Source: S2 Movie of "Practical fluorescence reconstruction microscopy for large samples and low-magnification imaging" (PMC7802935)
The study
The authors train a neural network (U-Net) on matched transmitted-light and fluorescence images of cultured cells. The network then predicts a fluorescence image from transmitted light alone, and the authors test how useful such predictions are for routine cell analyses.

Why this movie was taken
It applies the method to a time-lapse of MDCK kidney epithelial cells, 20x, with no drug or other treatment described. Cells stably express E-cadherin:dsRed (cell-cell junctions); nuclei are labelled with a live Hoechst-type dye. Two rows of four panels: top row junctions, bottom row nuclei. Left to right: DIC (the network input), real fluorescence (green), network prediction (red), and merge (yellow where green and red overlap). Green and red are display colours. Each panel is about 500 µm wide. Frames are 20 min apart; the printed clock runs 00:00 to 01:20 (read as h:min), 5 frames. It is not stated whether all frames show the same field.

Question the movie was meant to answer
How do the predicted junction and nuclear images compare with the real fluorescence, across the field and over time?

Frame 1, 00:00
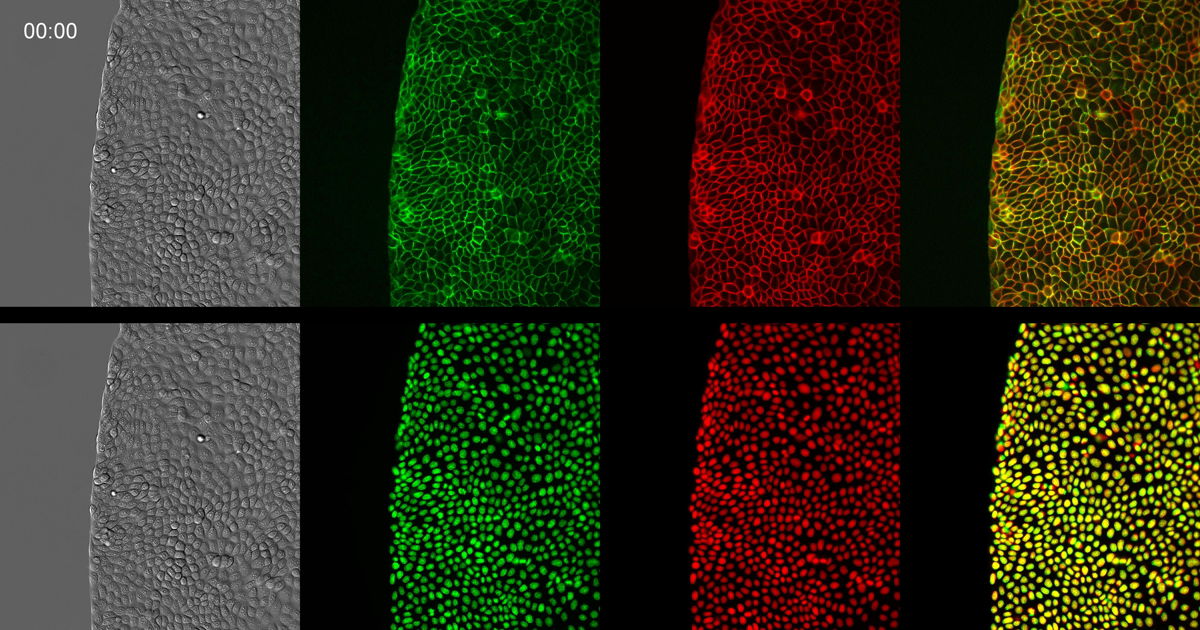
MDCK cells form a kidney epithelial sheet in which E-cadherin on each cell binds E-cadherin on its neighbours. Inside the cell, catenins couple these contacts to actin, so the sheet holds together while its cells divide, rearrange and move. E-cadherin:dsRed reports those junctions and the Hoechst-type dye reports DNA. The network sees neither; it must infer both from DIC, which shows gradients in optical path at cell borders and nuclei. The test is whether shape and refractility carry enough information to place them.

The sheet is confluent, with a smooth free margin facing empty substrate and no obvious leader-cell fingers. E-cadherin outlines a continuous polygonal mesh, and nuclei are more crowded in some regions than others, so packing is uneven. Scattered cells have rounded up inside ring-like E-cadherin outlines. Several hold one bright, bar-shaped block of DNA, as expected of a metaphase plate, and one rounded pair shares a fresh, straight E-cadherin border, so it has probably just divided. The sheet is therefore probably still proliferating while confluent.

Most predicted nuclei coincide with dyed ones, with mismatches scattered inside the sheet and along its margin, perhaps where cells overlap or round up. Predicted junctions follow much of the real mesh, but their relative brightness differs: measured E-cadherin is stronger toward the margin and weaker deeper in, and the prediction falls off less. Border position thus seems easier to infer than E-cadherin abundance, which may vary between cells without changing their shape.

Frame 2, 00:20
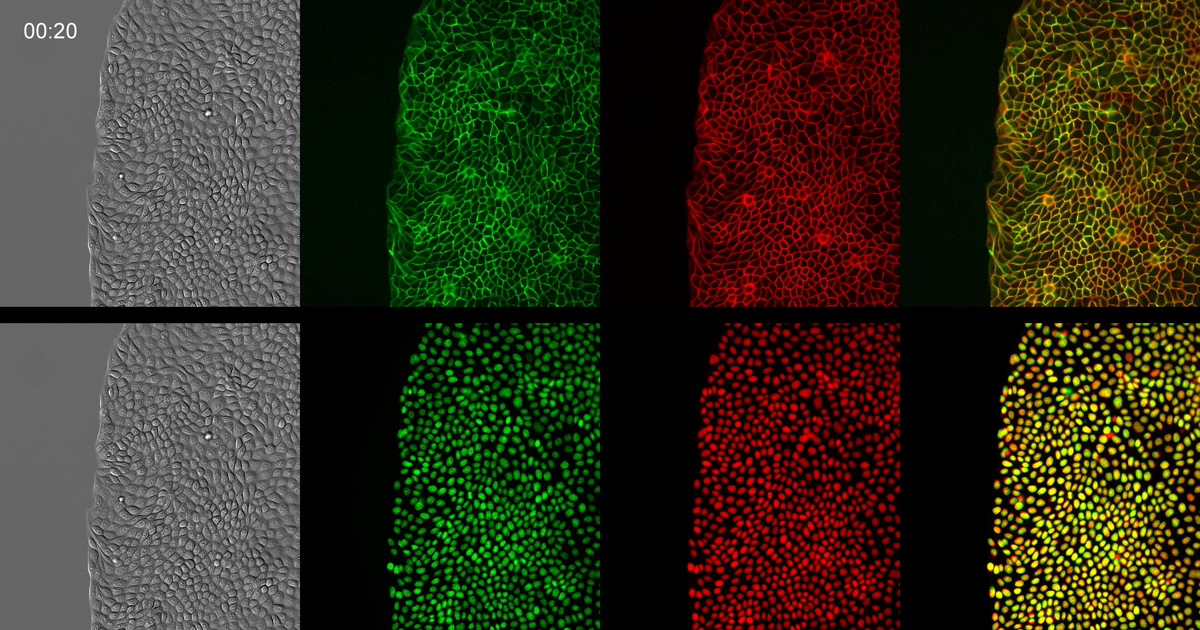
The sheet is remodelling beside its free margin without coming apart or advancing: the average margin position is unchanged to within a couple of micrometres. Along the lower margin, compact polygonal cells give way to long, thin ones whose E-cadherin borders fan inward from a slight bulge. The cells there are probably spreading or pulling toward open substrate and stretching neighbours through their junctions, although contraction along the edge could also gather the borders. No gap opens in the mesh, so adhesion holds as shape changes. A few refractile bodies recur in similar relative positions, which suggests the same field, but I cannot follow most cells one by one.

The set of rounded, ringed cells has turned over at least in part, and those now present again hold bar-shaped DNA. They are probably in metaphase, so cells keep dividing while the sheet deforms. No extrusion is resolved.

The network redraws the mesh to match the new shapes, so it is reading current cell form. It still underestimates some bright E-cadherin strands at the margin and makes deeper junctions relatively too strong. Nuclear positions still agree, but dyed nuclei are about 15% dimmer relative to the prediction across the whole field, as bleaching, dye loss or display scaling could produce.

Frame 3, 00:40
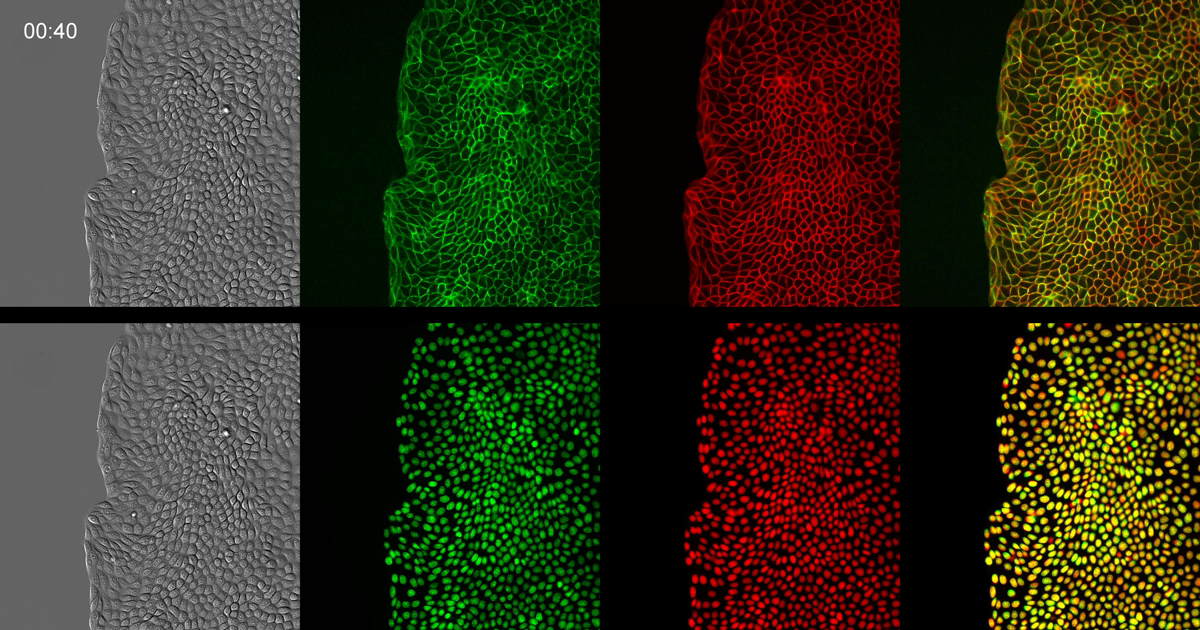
The sheet is now deforming unevenly: its margin has folded into a sharp notch beside a blunt lobe, which develops from the slight bulge with fanned cells. The lobe gains less than 10 µm, while the margin at the notch draws back by about 20 µm, so retraction makes more of the new shape than advance does. Two refractile bodies on the sheet also shift 20-30 µm inward. Edge cells are probably pulling unequally, with those at the notch drawn inward or toward the lobe. Cells above the notch have become broader, with wider-spaced nuclei, while a crowded band of small cells lies behind them. E-cadherin stays continuous around the notch, so adhesion is transmitting the strain. Most rounded, ringed cells are gone, probably because they finished dividing.

The network reproduces the notch, lobe and crowding. In the lobe its junctions are relatively strong, so my earlier claim of underestimated margin E-cadherin does not hold everywhere. Nuclei look too bright in the prediction across the field, with individual errors of both signs at the margin. The network again misses a bright E-cadherin streak beside a refractile body. It also misses a blurred, dye-bright nucleus that has been present since the start, perhaps lying out of the sheet's plane.

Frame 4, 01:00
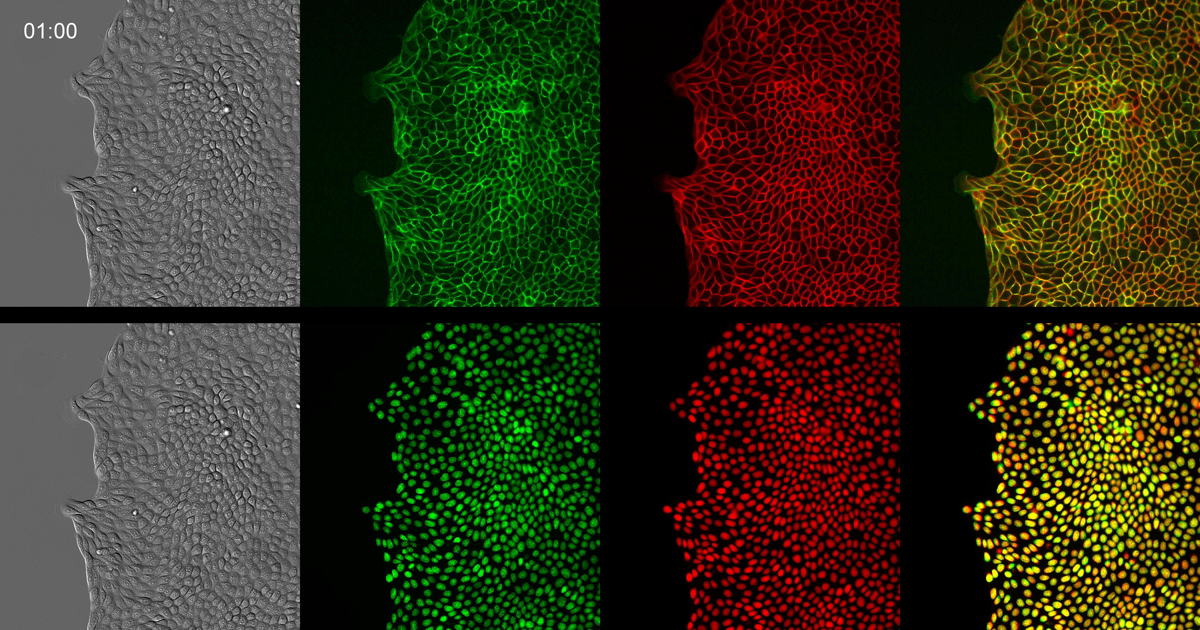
The sheet is now invading open substrate at discrete points. The lobe has sharpened into a tip, and a second tip has grown where the margin above was nearly smooth. Each probably has one or two leader cells: a broad, thin lamella extends ahead of the foremost nuclei, two-lobed over two nuclei at the upper tip, and E-cadherin borders converge behind it, so followers appear to be pulled along through their junctions. This favours protrusion over edge contraction as the origin of the earlier fan. The margin between the tips is a smooth concave arc and advances only about 10 µm; in other MDCK sheets, actomyosin cables along such margins limit new leaders (PMC4831833), but actin is unlabelled here. The tips moved roughly 60 and 45 µm. In the authors' phase-contrast MDCK movie, also at 20 min per frame, only the fastest 1% of the margin gains about 30 µm per frame, so this advance is unusually fast if the interval is truly 20 min.

The network recovers both tips and their stretched mesh, but underpredicts the diffuse E-cadherin signal over the lamellae. It also underpredicts the two foremost upper-tip nuclei, while nuclei across the rest of the field still tend to come out too bright. The bright streak beside the refractile body remains poorly predicted.

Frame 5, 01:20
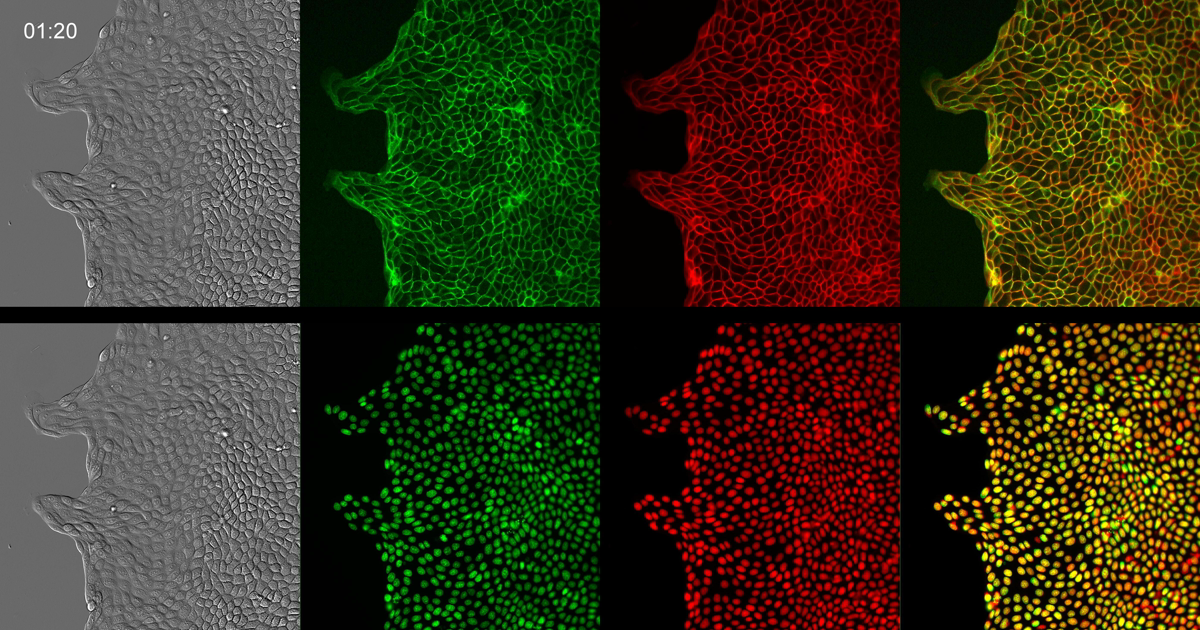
The sheet's two tips have matured into multicellular fingers, about 70 and 50 µm farther out, while the arc between them gained only about 10 µm, so invasion stays local. Several cells, elongated along each finger's axis, follow its front, and E-cadherin borders run unbroken back into the sheet. Followers thus migrate collectively, probably through their own traction as well as pull from the front. Tissue roughly 125 µm behind the upper finger moves about 20 µm outward, whereas most tissue beyond about 240 µm hardly moves. The zone between is therefore being stretched, which fits its wider-spaced nuclei and the crowding that persists deeper in. This advance is too fast for ordinary MDCK migration, so I would not derive speeds from the clock.

Some cells are probably dying. Beneath a new bright E-cadherin focus deep in the sheet, and beneath another at the margin beside a refractile round body, nuclei have broken into small specks of DNA that were not there at 01:00. Borders converge on the deep focus, as neighbours might when closing around an apoptotic cell, but no cell is seen leaving.

The network recovers both fingers and their aligned borders, but underpredicts diffuse E-cadherin at the fronts, the deep foci and the upper finger's foremost nucleus. It draws smooth, whole nuclei where the DNA is fragmented. Agreement drops mainly deep in the sheet, where junctions and many nuclei come out too bright, so shape remains more predictable than abundance.

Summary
MDCK cells form an epithelial sheet in which E-cadherin contacts hold neighbours together and can pass force between them. At 00:00 the sheet was confluent, with a smooth free margin and uneven packing. By 00:20 cells near the lower margin had elongated and their borders fanned from a slight bulge. By 00:40 a lobe and notch had formed, the notch mainly by retraction of about 20 µm, with broad cells at the edge and a crowded band behind. At 01:00 two tips carried thin lamellae into open substrate. By 01:20 they were multicellular fingers, while the arc between them and most of the deep sheet had barely moved. The junction mesh stayed continuous, so the sheet changed shape without visibly breaking. Protrusion by front cells, with followers pulled and crawling behind, is the likeliest mechanism, but neither force nor actin was imaged. Rounded cells at 00:00 and 00:20 held bar-shaped DNA, so they were probably dividing; at 01:20 fragmented nuclei suggest a few dying cells. The tips advanced about 45-70 µm per frame. In the authors' phase-contrast MDCK movie the fastest 1% of margin needs about an hour for that, so the printed clock is doubtful.

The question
The movie answers this partly. About 95% or more of dyed nuclei have a predicted nucleus within 5 µm in every frame, against roughly 25-30% when the two images are offset. Predicted borders also follow the sheet from smooth margin (00:00) through notch (00:40) to fingers (01:00, 01:20). Pixel-by-pixel agreement is steady to 01:00 (correlation about 0.79 for junctions, 0.90 for nuclei), then falls at 01:20 (0.72 and 0.86), mainly deep in the sheet; nuclear positions still match there, so intensity and shape errors grew. Deeper junctions tend to be too strong, while some bright E-cadherin foci (00:40, 01:20) and diffuse signal over lamellae (01:00, 01:20) are too weak. Dyed nuclei dim by about a quarter relative to their predictions between 00:00 and 01:20, field-wide, which bleaching, dye loss or scaling could cause. The network also replaces fragmented nuclei with smooth ones. Cell form thus predicts position better than protein or dye abundance, or an unusual nuclear state. One field, compressed and with unknown display scaling, gives only approximate accuracy.

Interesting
1. Two fingers arose roughly 160 µm apart, separated by a nearly stationary arc. Leaders in other MDCK and HaCaT sheets are spaced 162 ± 30 µm, matching the distance over which stress is correlated (PMC6110746). Pulling by leaders may be coupled to restraint by a contractile edge cable. The pattern is clear, the mechanism a guess, and two fingers give one spacing. Test with actin and myosin imaging, traction microscopy and laser cutting of the arc; check acquisition times before calculating speeds.

2. Two refractile bodies appear to shift inward by about 30-40 µm from 00:00 to 00:40 while the lower margin barely moves; the one near the lower finger then shifts outward by 01:20. From 01:00 to 01:20 tissue behind the upper finger moves about 20 µm outward while most of the deep sheet stays put. Edge spreading may compress the interior before fingers stretch it, explaining the crowded band. Confidence is moderate for the late stretch and low for the early compression, since the bodies may not be the same or attached. Test by tracking nuclei at shorter intervals.

3. At 01:20 DNA is broken into specks beneath two new E-cadherin foci, one deep and one at the margin, while the network paints intact nuclei. These are probably apoptotic cells being closed around by neighbours; nuclear fragmentation marks the start of apoptotic extrusion in MDCK sheets (PMC7810754). The specks are clear, death and extrusion are not shown. A different focus, beside a refractile body from 00:00 to 01:20, shows no such fragments and may be debris or a lasting rosette. Test with confocal stacks and a caspase reporter, and train the network on dying cells.

